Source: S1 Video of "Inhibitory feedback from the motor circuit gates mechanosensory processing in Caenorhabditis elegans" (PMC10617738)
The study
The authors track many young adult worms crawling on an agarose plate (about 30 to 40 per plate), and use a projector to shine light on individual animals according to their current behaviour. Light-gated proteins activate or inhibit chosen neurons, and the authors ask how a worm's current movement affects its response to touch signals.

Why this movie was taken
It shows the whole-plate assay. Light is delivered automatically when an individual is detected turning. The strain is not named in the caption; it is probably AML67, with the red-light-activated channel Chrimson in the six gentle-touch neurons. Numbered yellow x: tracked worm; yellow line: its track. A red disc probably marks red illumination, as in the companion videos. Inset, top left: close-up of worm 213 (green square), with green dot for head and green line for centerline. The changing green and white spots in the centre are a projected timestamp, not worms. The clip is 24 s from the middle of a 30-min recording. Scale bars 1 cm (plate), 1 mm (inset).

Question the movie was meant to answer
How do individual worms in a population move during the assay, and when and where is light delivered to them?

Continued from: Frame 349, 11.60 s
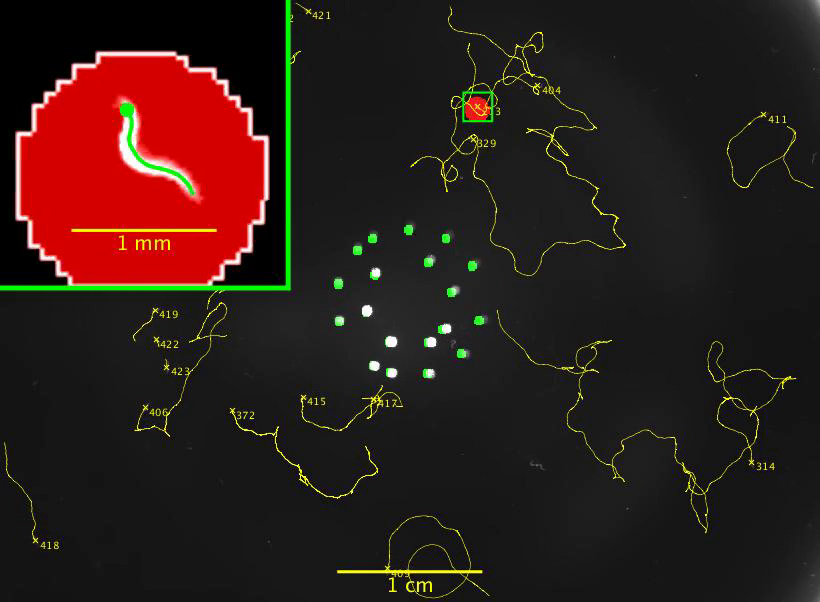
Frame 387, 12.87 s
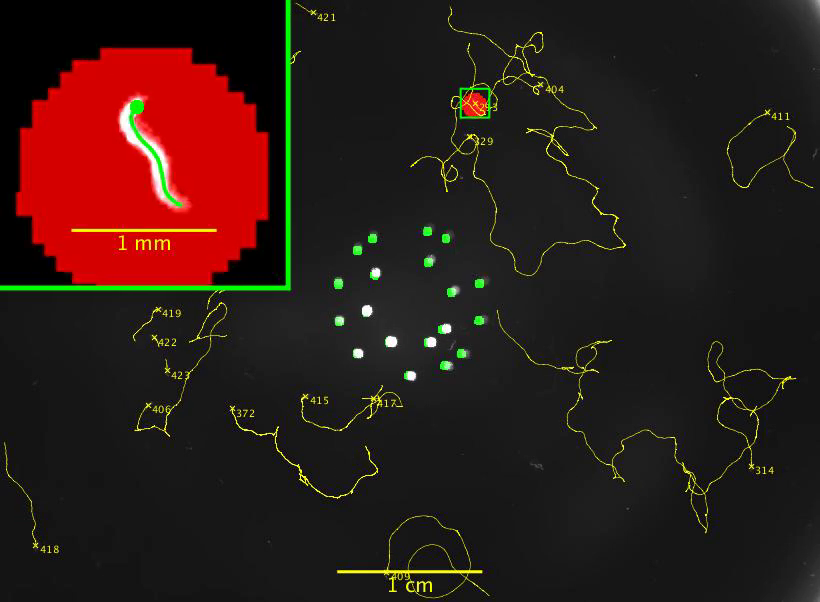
Worm 213 keeps its forward rhythm through nearly 5 s of light, passing another complete head alternation down its body. The head swings to one side until about 12.0 s, then reverses and is hooked the opposite way by 12.87 s. The bend made in the first swing moves from neck to past mid-body, while the older steering bend slides into the tail and almost leaves. This head-to-tail order is forward drive, and the half-cycle of about 0.9 s and advance of roughly 0.3 mm resemble the previous interval. Touch-neuron drive, if present, has neither stopped nor visibly quickened the motor rhythm; sensory adaptation may also weaken it during such long light.

The outline disappears by about 12.7 s although the disc remains. Given the lag at onset, light is probably about to end after some 5 s, versus 3 s for 418, matching the 1, 3 and 5 s pulses used in the published assay (PMC8827482). Worm 418 advances about 0.3 mm after its light, like unlit 329 and 411, with no visible reversal.

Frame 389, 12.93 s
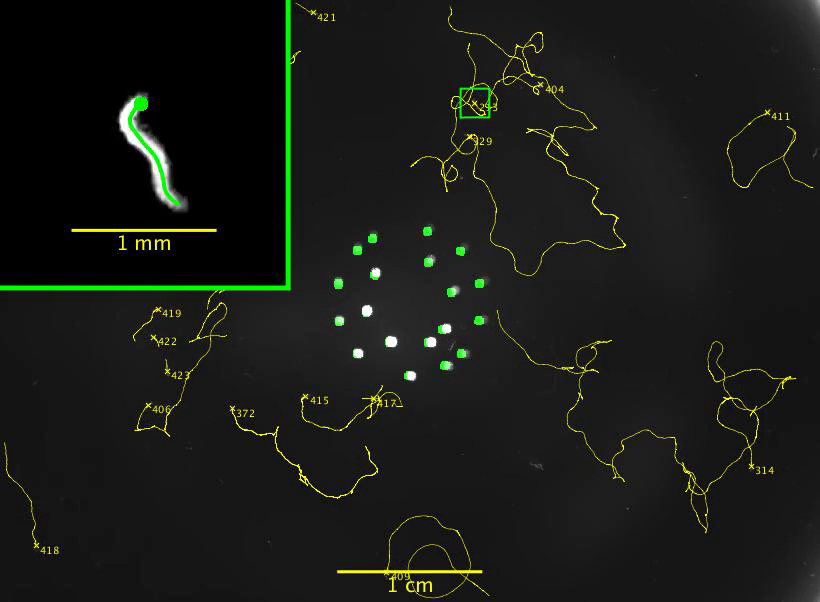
Worm 213's stimulus ends here. The light goes off between 12.87 and 12.90 s, after about 4.9 s, and every tracked worm on the plate is now unlit. This confirms that its exposure was longer than 418's roughly 3 s. If Chrimson is present, its channels should close within tens of milliseconds, so the touch neurons should be repolarising and their drive to the command interneurons falling.

The motor system shows no response to the light ending. The head tip moves about 0.03 mm further into the hook that was already forming, the bends behind it hold their places, and the tail stays put. This is probably the same head swing continuing, because muscle would hardly have had time to reflect a change in sensory input. Worm 213 thus went through its whole exposure without a visible reversal, but whether its speed or rhythm changes without light can only be judged over the next second or two.

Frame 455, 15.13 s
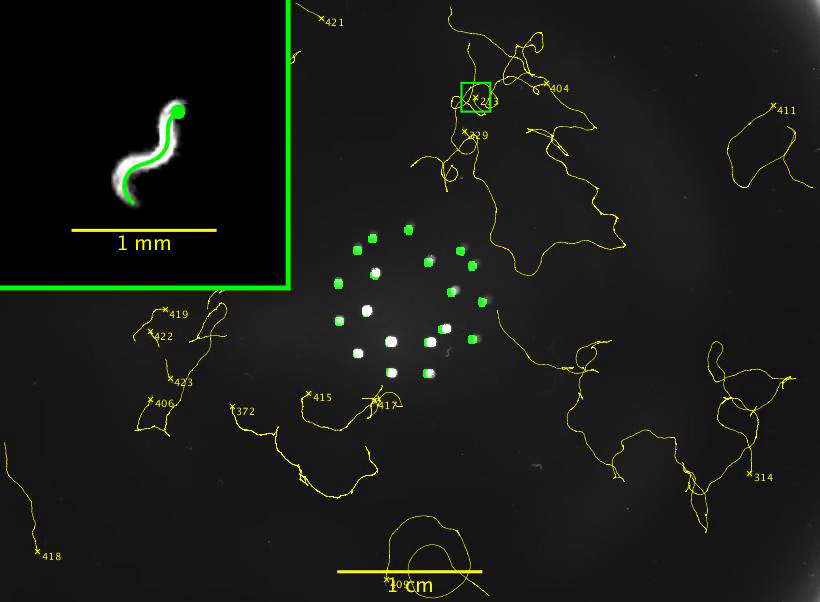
Worm 213 keeps crawling forward after its light ends, turning the head swing already under way into a strong steering bend. The neck bends until about 13.67 s, when the head points across the body. That bend then slides past mid-body toward the tail while the head starts a counter-bend and swings back again by 15.13 s. The body axis rotates about 50°, probably through biased head and neck contraction.

This swing lasts about 1.6 s, against roughly 1 s before, and the next about 1.2 s. The worm's net advance is only some 0.4 mm in 2.2 s because its path curves: along the body it moves about 0.5 mm, or 0.22 mm/s, close to the 0.23 mm/s averaged under light. Losing touch-neuron drive therefore did not clearly slow it. The hook began before offset and resembles the unlit steering at 1.5–3 s, so spontaneous steering is enough to explain the long swing.

No worm is visibly lit now. Most neighbours, including 418, travel 0.4–0.7 mm, while 372 and 417 barely move. Worms 422 and 423 separate from 2.5 to 3.6 mm, strengthening the case that they had been two worms in contact.

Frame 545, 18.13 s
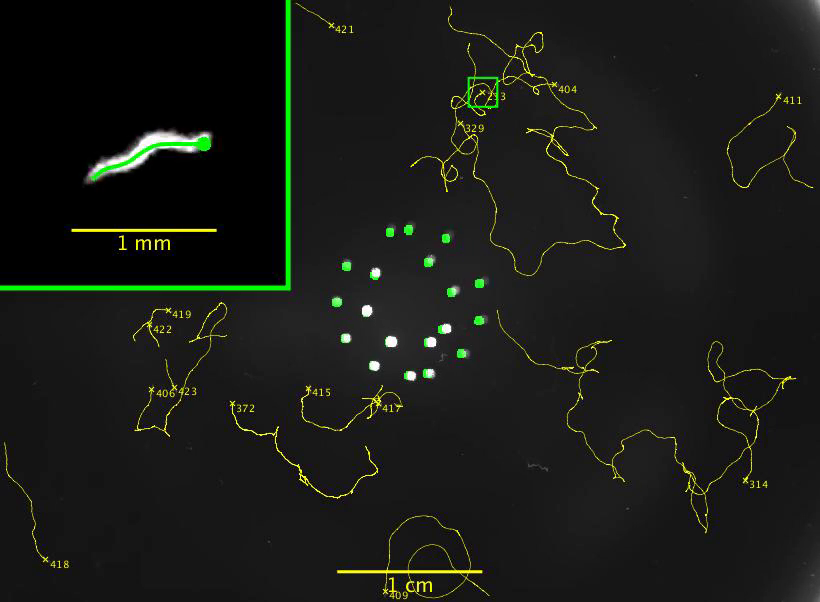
Worm 213 leaves its steering bend and settles back into regular forward crawling without light. The old deep bend slips off its tail by about 16.1 s while the head swings to one side at 15.63 s, the other at 16.63 s and back at 17.63 s. Each half-cycle is again about 1 s, as under light, and bends still pass tailward, probably through B-type motor neurons. They become shallower, so the worm ends nearly straight, its long axis turned about 45° since 15.13 s, mostly in the first second.

It advances about 0.6 mm in 3 s, close to its recent pace. The slow 1.7 s swing around light offset was therefore temporary, which fits one spontaneous steering bend better than a lasting loss of touch-neuron drive.

No worm is lit. Worm 418 travels about 0.8 mm without visible backing, like never-lit 409 and 411, while 372 covers only 0.2 mm. This spread in speed persists without stimulation, so a single response needs comparison across many worms.

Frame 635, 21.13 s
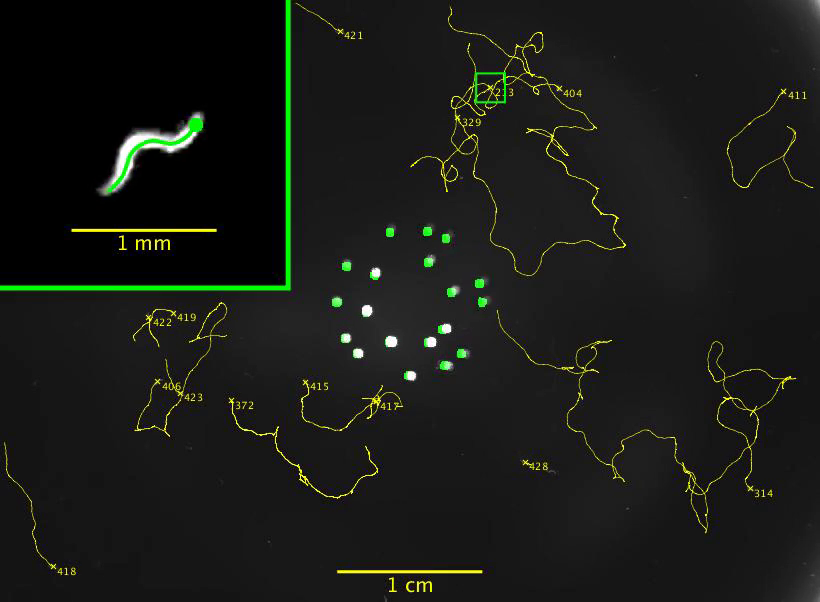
Worm 213 keeps crawling forward without light and makes a sharper undulation after its nearly straight moment at 18.13 s. The head swings hard to one side, bending the neck roughly 90° by 19.13 s. It then curves the opposite way by 20.13 s and back by 21.13 s, while the first bend travels through mid-body and almost leaves at the tail. The half-cycle is still about 1 s and the advance about 0.6 mm in 3 s, so bend depth varies while rhythm and pace hold. Head and neck motor neurons probably adjust contraction strength, with B-type neurons still relaying bends. The worm's length-to-width ratio dips to about 2.8, again below the published trigger of 3.5, but no light comes, as expected within the 30 s minimum gap after its stimulus at 8 s (PMC8827482).

No worm is visibly lit. Worm 409's track ends as it reaches the image edge, so its loss reflects leaving view, not stopping. Track 428 starts near where 416 and 371 met and moves about 0.4 mm, leaving a faint shape behind it. It is probably one of those worms separating under a new number, so identities and behavioural histories break at contact.

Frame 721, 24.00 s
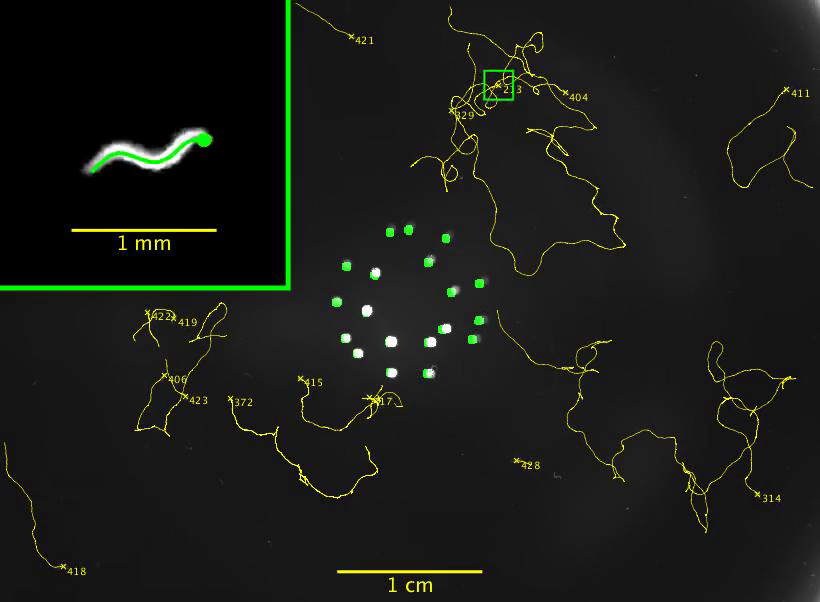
Worm 213 ends the clip in steady forward crawling, with no lasting change in its movement visible 11 s after its light went off. Its head bends one way by about 22.1–22.6 s, the other way by 23.5 s, and starts back by 24 s, while each bend slides from neck to mid-body and on toward the tail. Half-cycles of about 1.2 s and an advance of roughly 0.6 mm match its recent pace. Shallower bends and a 20–25° change in heading fit small, probably spontaneous, asymmetries in head and neck contraction.

No worm is visibly lit. Worm 411 slows to about 0.2 mm while 417 covers about 0.6 mm, so behaviour shifts without visible stimulation. Worm 428 moves away from the faint shape beside it, from about 1.9 to 3 mm, supporting separation after contact.

Visible light reached only 408, 213 and 418, individually; the very weak control dose used in the published assay (0.5 µW/mm², PMC8827482) would probably not show here. Worms 213 and 418 showed no visible reversal and 408 was unresolved, but without turning worms known to be unstimulated this cannot show that turning suppresses the touch response.

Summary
*C. elegans* crawls by sending alternating body-wall muscle bends along its body, and reorients through reversals and deep turns. Gentle-touch neurons can bias this circuit toward backing or forward movement; if this is AML67, red light drives them through Chrimson.

Worm 213 made an unlit steering bend at 1.5–5 s, paused, backed up about 0.1 mm at 5.9–6.7 s, then hooked its head sharply by 7.8 s. Light reached it just before 8.0 s, after the turn had begun. Its head led out of the hook, and a counter-bend opened it from 8.4 s. By 10.2 s regular forward undulation had resumed, continuing through light offset near 12.9 s. It showed no visible reversal under light, and moved at about the same pace along its body with light (0.23 mm/s) and after it (0.22 mm/s).

Worm 408 was lit from the start until about 2.2 s, and 418 from about 8.4 to 11.3 s, at about half the brightness of 213's light. Worm 418 travelled about 0.6 mm in the light, at its earlier pace. Visibly unlit worms ranged from nearly still to steadily crawling, and 417 doubled back along its own track at about 7.5–10 s.

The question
The movie answers this partly. Individuals move independently: long runs, loops and corners coexist with near-stationary animals, as the tracks at 0 and 24 s show. Visible light is local to single worms. It covers 408 at 0 s, 213 from about 8 to 12.9 s, and 213 and 418 together at 9.67 s, while their neighbours stay dark. The roughly 3 s and 5 s pulses and two brightnesses fit the published assay, which used 1, 3 or 5 s and 0.5, 40 or 80 µW/mm² (PMC8827482). The weakest dose might not show here.

For 213, the frames at 7.8–8.0 s clearly show delivery during a turn, and the disc then follows the worm. Its later and earlier deep bends drew no light although they passed the published shape threshold. The published 30 s minimum gap after each stimulus explains the later ones and probably the earlier one. Turning is unresolved for 408 and 418, so the trigger rule rests on one animal. Neither 213 nor 418 visibly reversed. In the paper's companion recordings, a forward-crawling worm reverses under light and a turning one does not, and earlier work found that AML67 worms ignore touch signals during turns (PMC6054533). This movie fits that, but without turning worms known to be unstimulated, or resolved forward crawlers under light, it cannot show it.

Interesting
1. Worm 213 kept head half-cycles near 1 s with and without light, although bend depth varied greatly; one steering swing lasted 1.6 s. Rhythm and steering strength may be controlled partly separately. Confidence is moderate, from one worm. Curvature analysis across many worms, with SMD or RIV silenced, would test this.

2. Worm 213's U at 3 s arose during forward crawling, whereas its hook at 7.8 s followed a short reversal; both were tightly folded. A shape-based trigger would treat them alike, yet they may be different motor states that gate touch differently. Confidence is low, because only the hook was lit. Stimulating at matched curvature, with and without a preceding reversal, while imaging AVA would help.

3. Worms 416 and 371 probably stayed in contact for about 9 s, and 408 and its untracked neighbour, later renumbered 422 and 423, for about 6 s. Contact could itself excite touch neurons and alter later responses, and renumbering breaks each worm's stimulus history. Contact is fairly likely; any effect on behaviour is a guess. Comparing wild type with touch-insensitive *mec-4* mutants after collisions would test it.

